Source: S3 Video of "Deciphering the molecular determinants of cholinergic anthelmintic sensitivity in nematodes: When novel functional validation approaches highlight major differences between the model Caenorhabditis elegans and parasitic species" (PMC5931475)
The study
The authors examine which acetylcholine receptor subunits matter for the response to the drugs levamisole and pyrantel in parasitic nematodes. They express subunits in Xenopus oocytes and in C. elegans, and use RNA interference in larvae of the sheep parasite Haemonchus contortus.

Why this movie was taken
It is part of the RNAi tests on second-stage (L2) H. contortus larvae, a stage that feeds and can take up siRNA from the medium. Larvae (Weybridge isolate) were soaked at 20°C in culture medium with 1 μM double-stranded siRNA targeting Hco-unc-38, which encodes a subunit of the levamisole-sensitive acetylcholine receptor, and filmed after 72 h. No drug is mentioned. Companion movies show larvae without siRNA and with siRNA against other subunits. Single greyscale view of many larvae in liquid; no fluorescent marker is described. Frame interval and scale are not stated; about half of the file's frames are repeats.

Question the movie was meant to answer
How do the larvae move and hold their bodies after 72 h with siRNA targeting Hco-unc-38, and does this differ from larvae without siRNA?

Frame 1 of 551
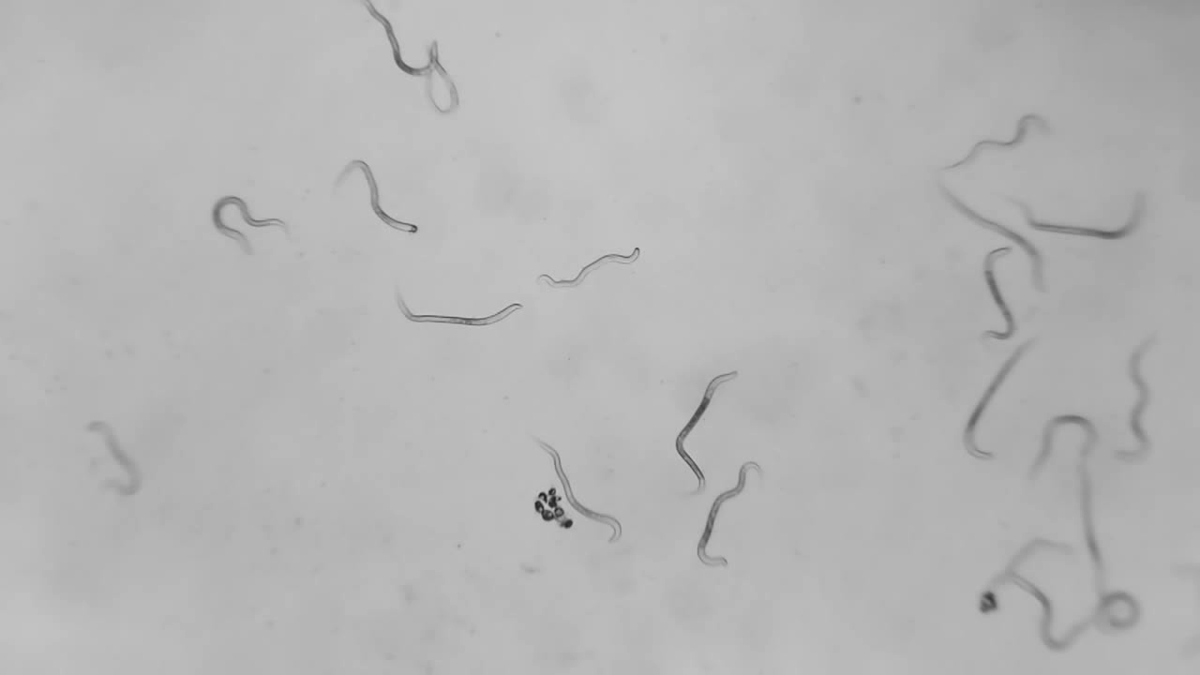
These are second-stage *Haemonchus contortus* larvae, each a pressurised, cuticle-bound tube bent by dorsal and ventral bands of body-wall muscle. In the well-studied relative *C. elegans*, cholinergic motor neurons excite muscle on one side while GABA neurons relax the opposite side, and alternation of the two sends bends along the body. Part of that excitation passes through the levamisole-sensitive receptor, a five-subunit cation channel that includes UNC-38. Here the larvae have spent 72 h with siRNA that should destroy *Hco-unc-38* mRNA, so fewer receptors should be assembled as old ones turn over. With no drug mentioned, the test is whether their own acetylcholine can still drive coordinated bending.

At this moment the larvae hold varied postures. Many have a fairly straight mid-body with one or both ends hooked, others form shallow S-shapes, and a few are looped or strongly curved. They are neither uniformly rod-straight nor tightly contracted, so body-wall muscle probably keeps some tone. The granular mid-body, most likely intestine, remains distinct in the sharper larvae, which suggests that they are structurally intact. One frame cannot separate a passing bend from a fixed posture, and blurred larvae may simply lie at other depths. Movement, and any difference from untreated larvae, remains to be shown.

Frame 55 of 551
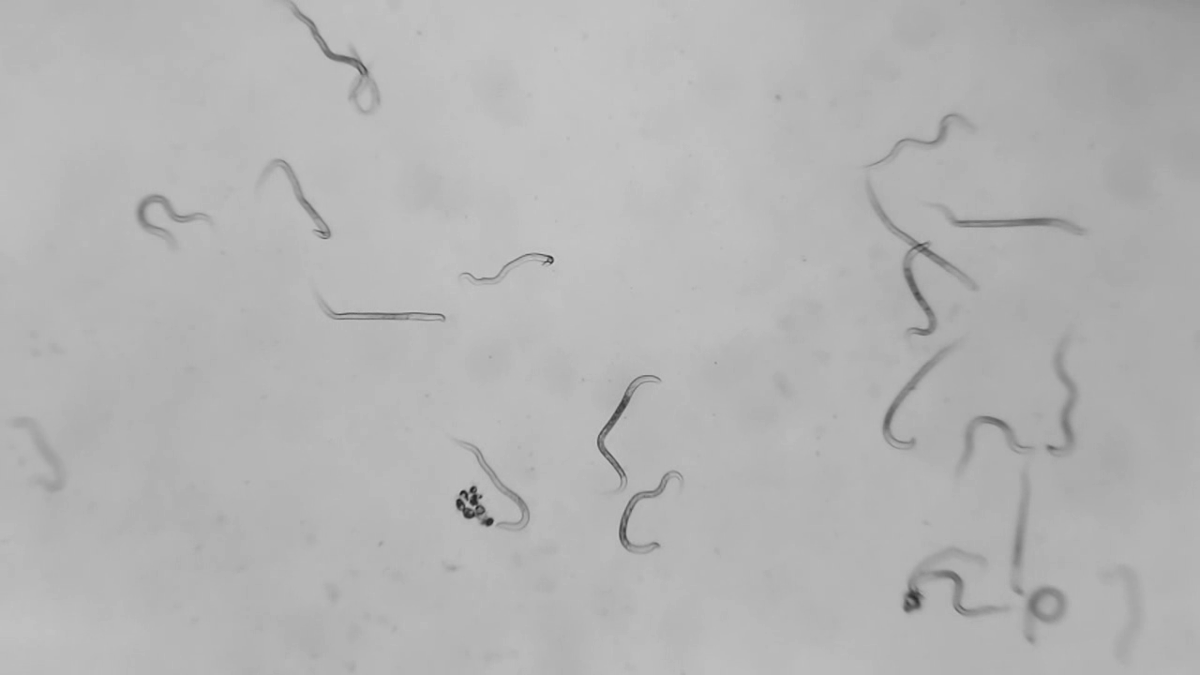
The larvae are alive and can still contract body-wall muscle, but in most of them bending is confined to one end and carries them nowhere. The whole field drifts together with the debris clump, so this displacement is not swimming. Against that drift, the straight larva lowers its blunt, probably anterior, tip, while its mid-body stays rigid and its tapered end stays hooked. The larva beside the clump curls one end in step by step, and the lower neighbour of the kinked larva deepens its hook into a C. Several others, including the hooked and ringed larvae, barely change.

One larva does more. The larva above the ringed one bows its trunk to one side, passes into a shallow S as its lower end bends the other way, and straightens again, about one slow cycle of whole-body bending. Neuromuscular excitation can therefore still reach the trunk, perhaps through leftover UNC-38-containing receptors or other acetylcholine receptors; *C. elegans* muscle also has a levamisole-insensitive type (PMC6083452). What looks weak is how rarely the other larvae spread alternating bends along the trunk, as might follow if reduced receptor number weakened excitation there. That link is a guess, since untreated larvae are not shown here, and the stiff mid-bodies could also reflect a pause.

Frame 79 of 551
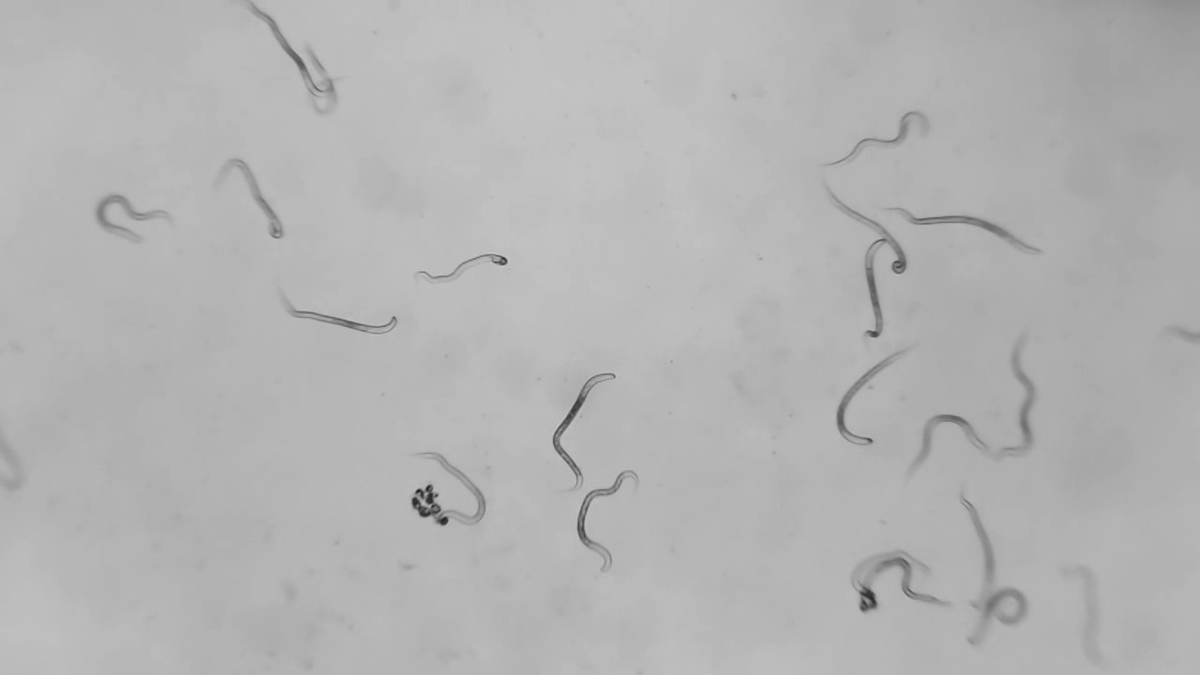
The larvae can switch the side on which they bend, so body-wall muscle on both sides still responds and relaxes, though bends remain slow to travel. The formerly straight larva, which had lowered its blunt tip, now hooks it the opposite way. The lower C-shaped larva reopens, swinging its free end outward. In the crossed pair, one end sweeps inward and winds into a tight coil, then stays coiled, suggesting sustained one-sided contraction there. The kinked larva beside the C keeps its mid-body angle throughout.

Two previously straight trunks also bow, one after a deeper bend near its end, so the mid-body stiffness noted earlier was at least partly a pause. That weakens the idea that trunk excitation is lost. Motor output looks poorly coordinated rather than absent: shared field drift still accounts for most displacement. Reduced UNC-38-containing receptors could probably unbalance the alternation, but untreated larvae are needed to show it.

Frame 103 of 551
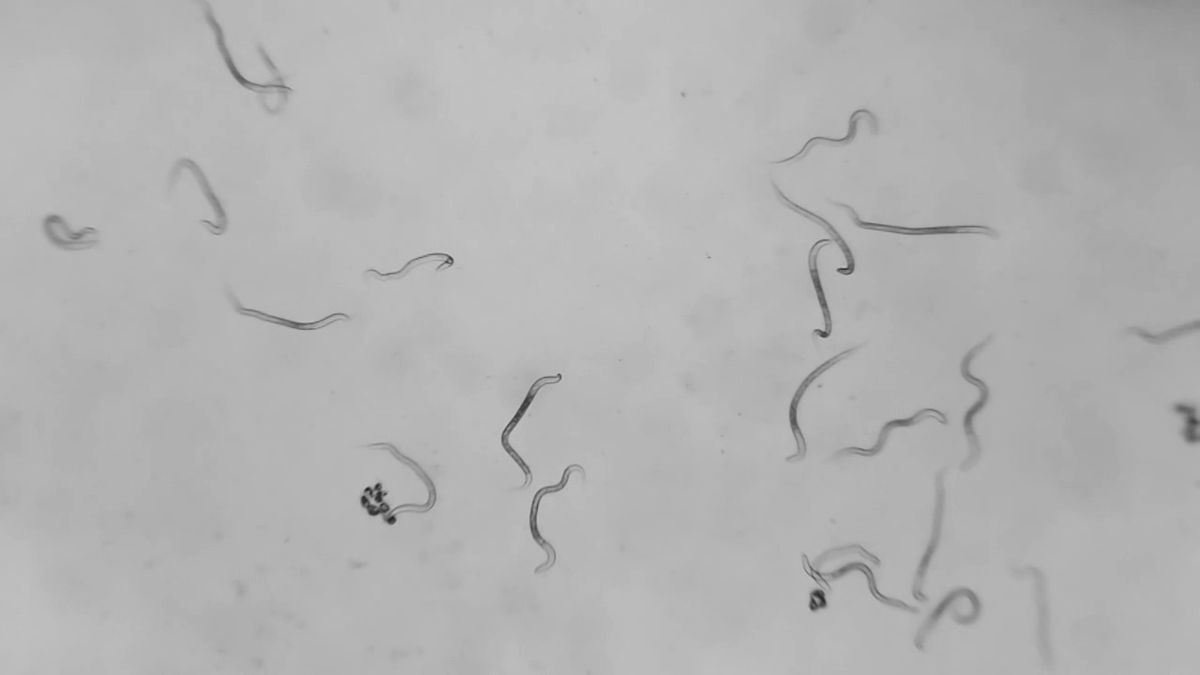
The larvae are now mostly releasing or reversing bends, so their muscles can relax as well as contract, but this still does not move them anywhere. In the crossed pair the tightly wound end loosens into an open hook, so the strong one-sided contraction there was temporary. The curved larva below that pair swings its hooked end back through straight until the tip turns the other way, while the rest of its trunk keeps its curve. The bowed larva beside the crossed pair straightens.

Three larvae bend more extensively. The one at the far edge quickly folds into a loop and holds it. The arched larva beside the curved one reshapes into an S, showing that opposite bends can coexist along one trunk. The larva above the ringed one deepens its bow, passes into an S as its lower part bends the other way, and then nearly straightens, repeating the slow whole-body cycle it made earlier. The kinked larva holds its angle and hooks only its tip.

Excitation and relaxation therefore both persist after *Hco-unc-38* siRNA, probably through leftover or other receptors, and in one animal they pass along the trunk in order. Bodies and debris still shift together, so any deficit would lie in how often or how strongly bends are launched; incomplete knockdown or normal idling could look the same.

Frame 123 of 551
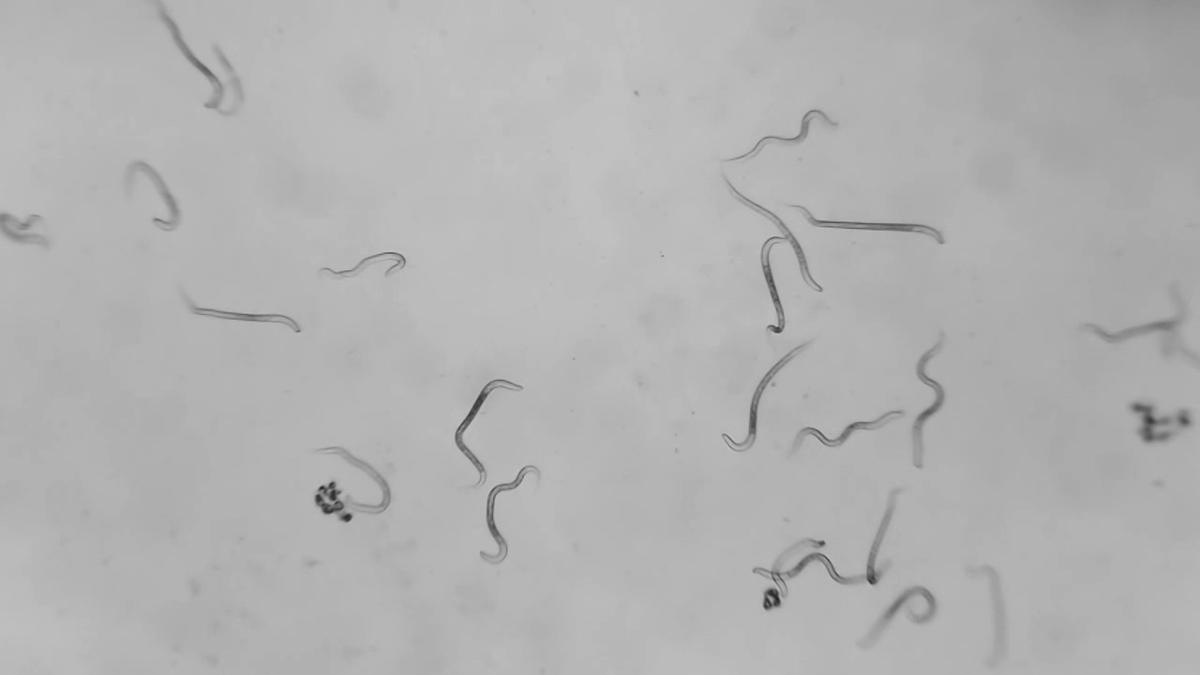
The larvae keep reversing bends at their ends while much of the trunk posture persists. In the kinked larva, the blunt, pale end, probably the head and pharyngeal region ahead of the granular intestine, first unhooks and then bends the other way; the mid-body angle never opens. The bowed larva below the crossed pair progressively deepens its outward tip hook into a J, so contraction recruits muscle a little farther back. One crossed larva opens its hooked end, and two nearly straight larvae turn one end downward.

Such end-biased movement fits separate control: in *C. elegans*, head muscles are driven by nerve-ring motor neurons and much of the trunk by ventral-cord neurons. Loss of UNC-38-containing receptors might impair trunk drive more, but this is a guess. Against a complete failure, the larva that reshaped from an arch into an S forms a new arch near one end as its opposite end straightens. No larva clearly propels itself beyond the shared drift.

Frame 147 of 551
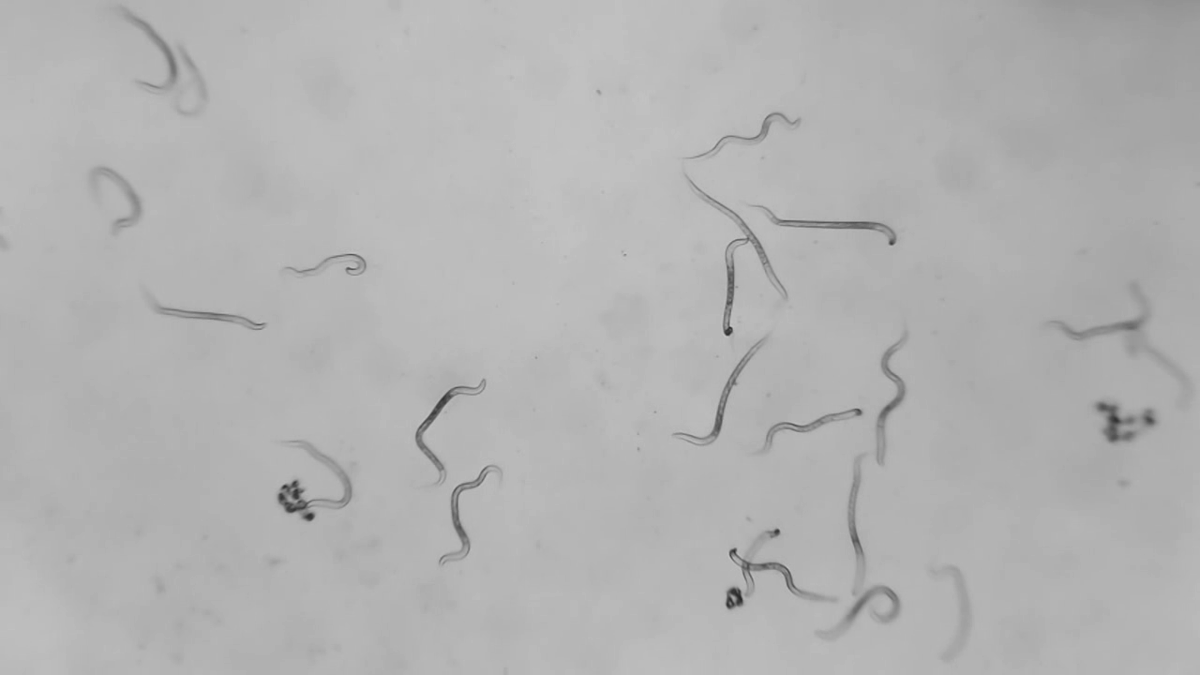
One larva again reorganises a large part of its trunk, so bending is not confined to the ends. The larva above the ringed one starts with its lower end folded and foreshortened, swings it out over the first half of the interval, then relaxes the remaining angle more slowly into a shallow curve. The contracted side must therefore release; renewed excitation of the opposite side may help, but elastic recoil of the pressurised cuticle could also contribute.

Elsewhere, mostly ends act. The kinked larva reverses its head bend again while its mid-body angle persists, its lower neighbour reverses its lower hook, and the bowed larva opens its J. The long straight larva instead tightens its hook.

Several tips darken as they probably tilt toward or away from the viewer, so some bending is hidden in depth and earlier "straight" or "stiff" readings may understate it. Motor output clearly persists after *Hco-unc-38* siRNA, but no larva sustains a travelling wave or moves clearly beyond the shared drift.

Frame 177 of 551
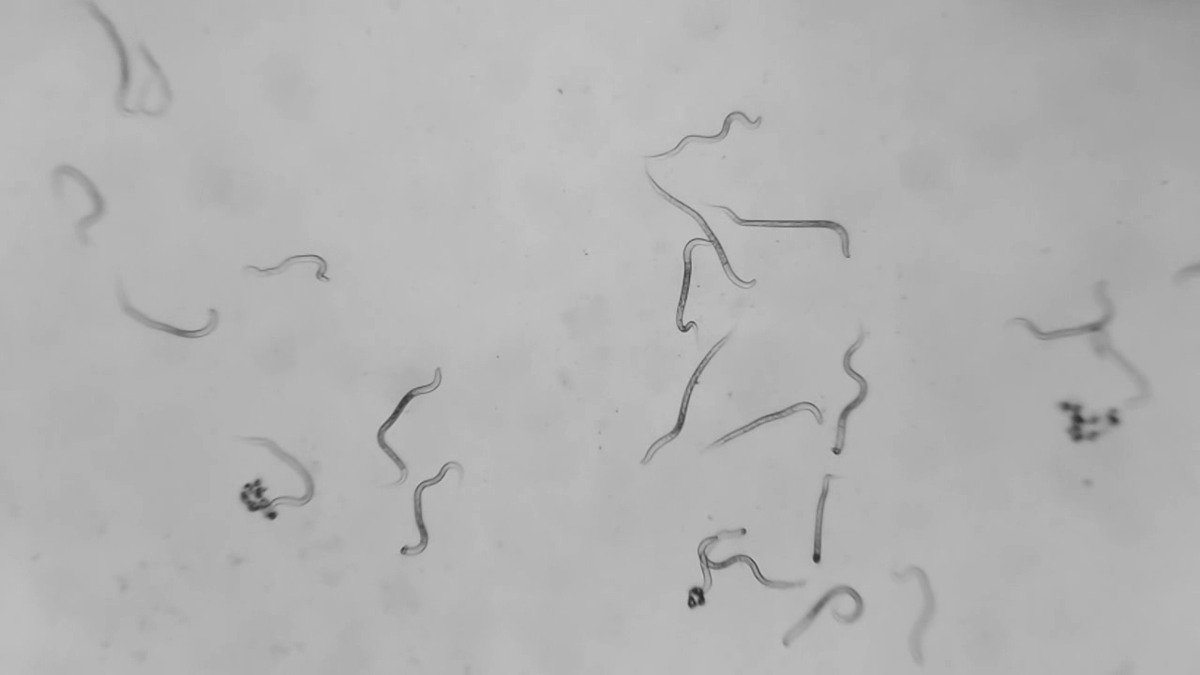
The larvae keep contracting and releasing muscle, and in one of them bending now engages the trunk as well as the tip. The nearly straight larva at the far side stays almost rigid for the first half of the interval, then bows its mid-body as its end curls upward into a J. This again argues against lost trunk excitation: after *Hco-unc-38* siRNA, its trunk muscle can still be recruited.

The larva beside the multi-bend one hooks one end while its opposite end unbends, but that far bend briefly returns before straightening, so this is not a clean travelling wave. The bowed larva continues to open its J, whereas the long straight larva extends its hook into a right-angled bend. The larva below them shortens as its lower tip darkens, most likely tilting in depth rather than contracting lengthwise.

The kinked larva keeps its mid-body angle while its head turns. Larvae still mostly shift with the debris, so bending remains uncoordinated for propulsion; whether knockdown causes that needs the untreated comparison.

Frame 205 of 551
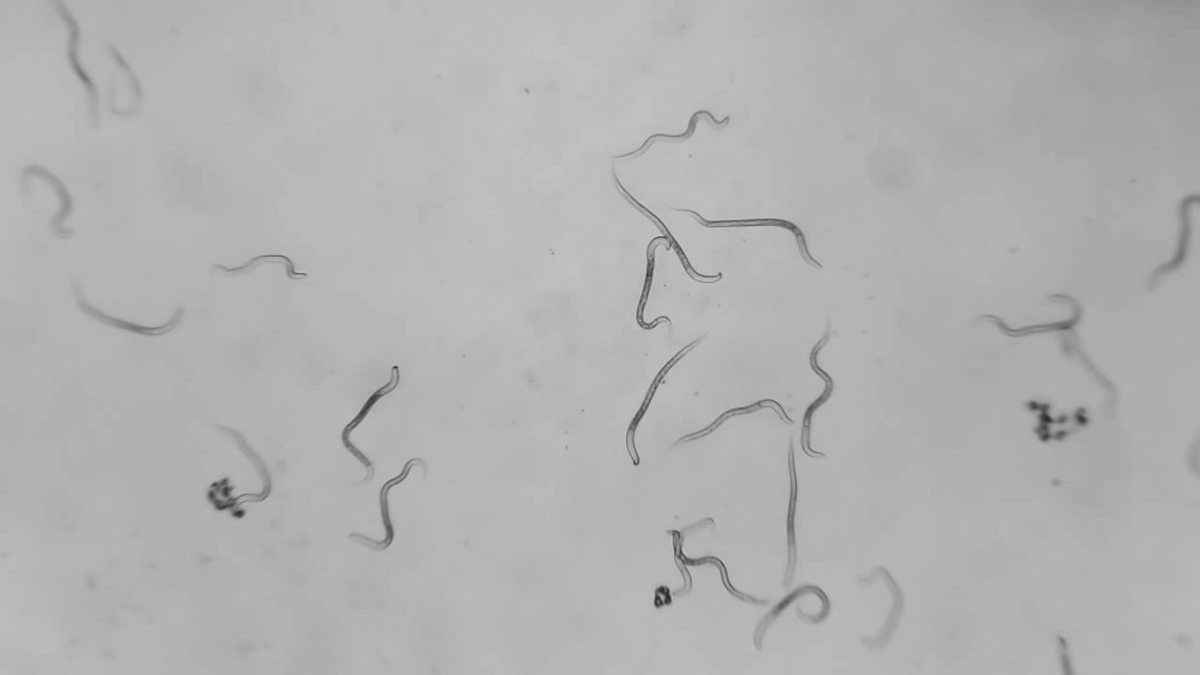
The larvae are mostly unwinding end bends, and some muscle activity now clearly acts in depth. The foreshortened larva regains its full length, quickly at first and then more slowly, as the dark zone at its lower tip shifts back along the body and fades. This supports a tilted or folded end swinging back into view, not a trunk shortened by contraction. The kinked larva's lower neighbour likewise reveals a longer end.

The bowed larva below the crossed pair carries its lower end through straight to the opposite side, leaving one smooth arc, so opposing muscle bands can still exchange dominance there. The long straight larva opens its right-angled bend while its mid-body stays rigid, and the multi-bend larva keeps its trunk curves as its lower tip hooks sideways. The tip of another larva now enters at the lower field edge and flips from one side to the other within a few frames, faster than its neighbours' bends, before it straightens.

Bending is therefore retained after *Hco-unc-38* siRNA. In most larvae posture changes remain local and bodies still drift with the debris. Weak receptor-driven coordination is possible; incomplete knockdown or ordinary idling remains equally open.

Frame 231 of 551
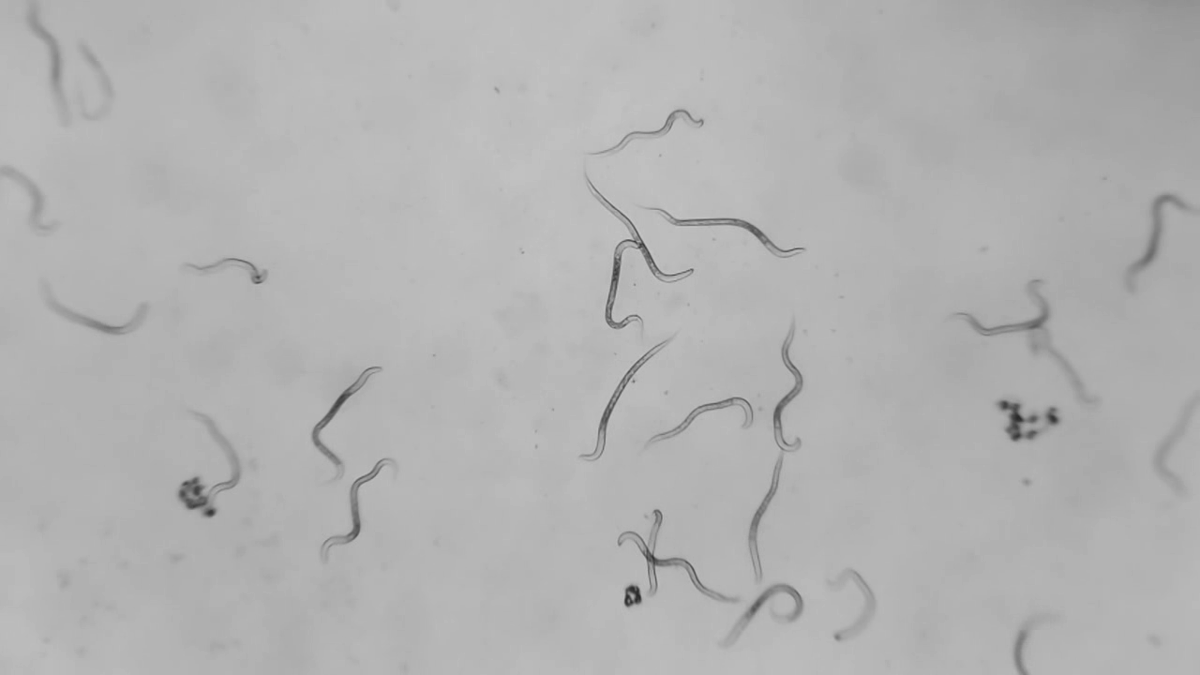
Two larvae now show that organised bending survives *Hco-unc-38* siRNA. The larva at the lower field edge pushes its front farther into view and alternates it quickly, one side, the other and back again, reversing about every eight frames. Only its front is visible, so the course of the bend along its trunk cannot be followed yet.

The larva above the ringed one again passes bends along its trunk in order, more slowly. It starts straight and bows to one side; as that bend shifts toward the upper, tapered end, an opposite bend forms near the lower end and then spreads into mid-body. Both muscle bands are recruited in sequence, probably by motor-neuron drive with stretch feedback, as in *C. elegans* (PMC8560089). It makes only about one cycle, with no clear movement beyond the shared drift.

Elsewhere the ends act. The bowed larva reverses its lower tip again, the long straight larva flips its end upward, and the larva beside the multi-bend one tightens a hook. The kinked larva still holds its mid-body angle.

The contrast between one fast larva and many slow ones argues against a general inability to alternate or propagate bends. What differs is how often each animal does so, through uneven knockdown, residual receptors or intermittent rest.

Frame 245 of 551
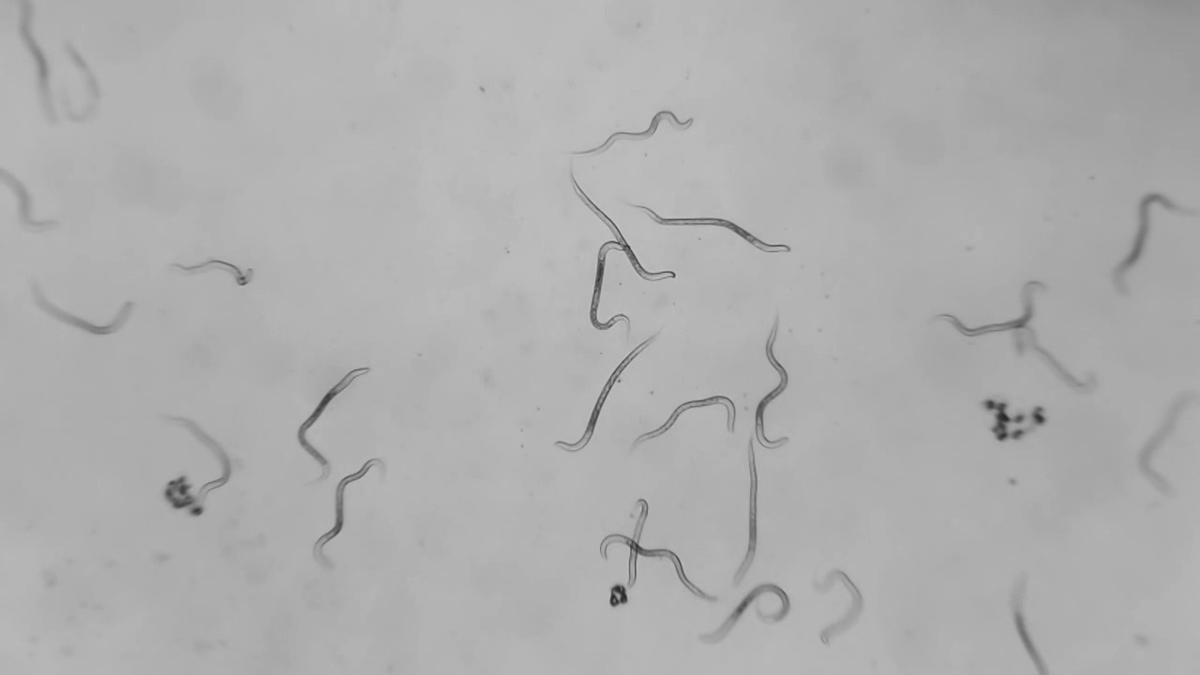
The larva at the lower field edge keeps alternating its body-wall contraction quickly. It opens its C, bends into the opposite curve and then largely straightens, all within this short interval. Only the front of its body is in view, so I cannot follow a wave along the trunk, but that front advances by roughly a fifth of a body length relative to the large debris clump and the small particle below it, so the bending probably already produces thrust. Fast switching between opposing muscle bands therefore survives *Hco-unc-38* siRNA in some animals.

The larva above the ringed one does not start another full cycle: its trunk bends flatten until it is nearly straight, while its lower end swings to the opposite side. Neighbours act locally: the bowed larva extends its lower hook sideways, and the multi-bend larva opens its hook but keeps its trunk curves.

This contrast between larvae could reflect uneven siRNA uptake, residual receptors or intermittent activity. In the slower larvae a sustained-rhythm defect remains possible but unproven without untreated larvae.

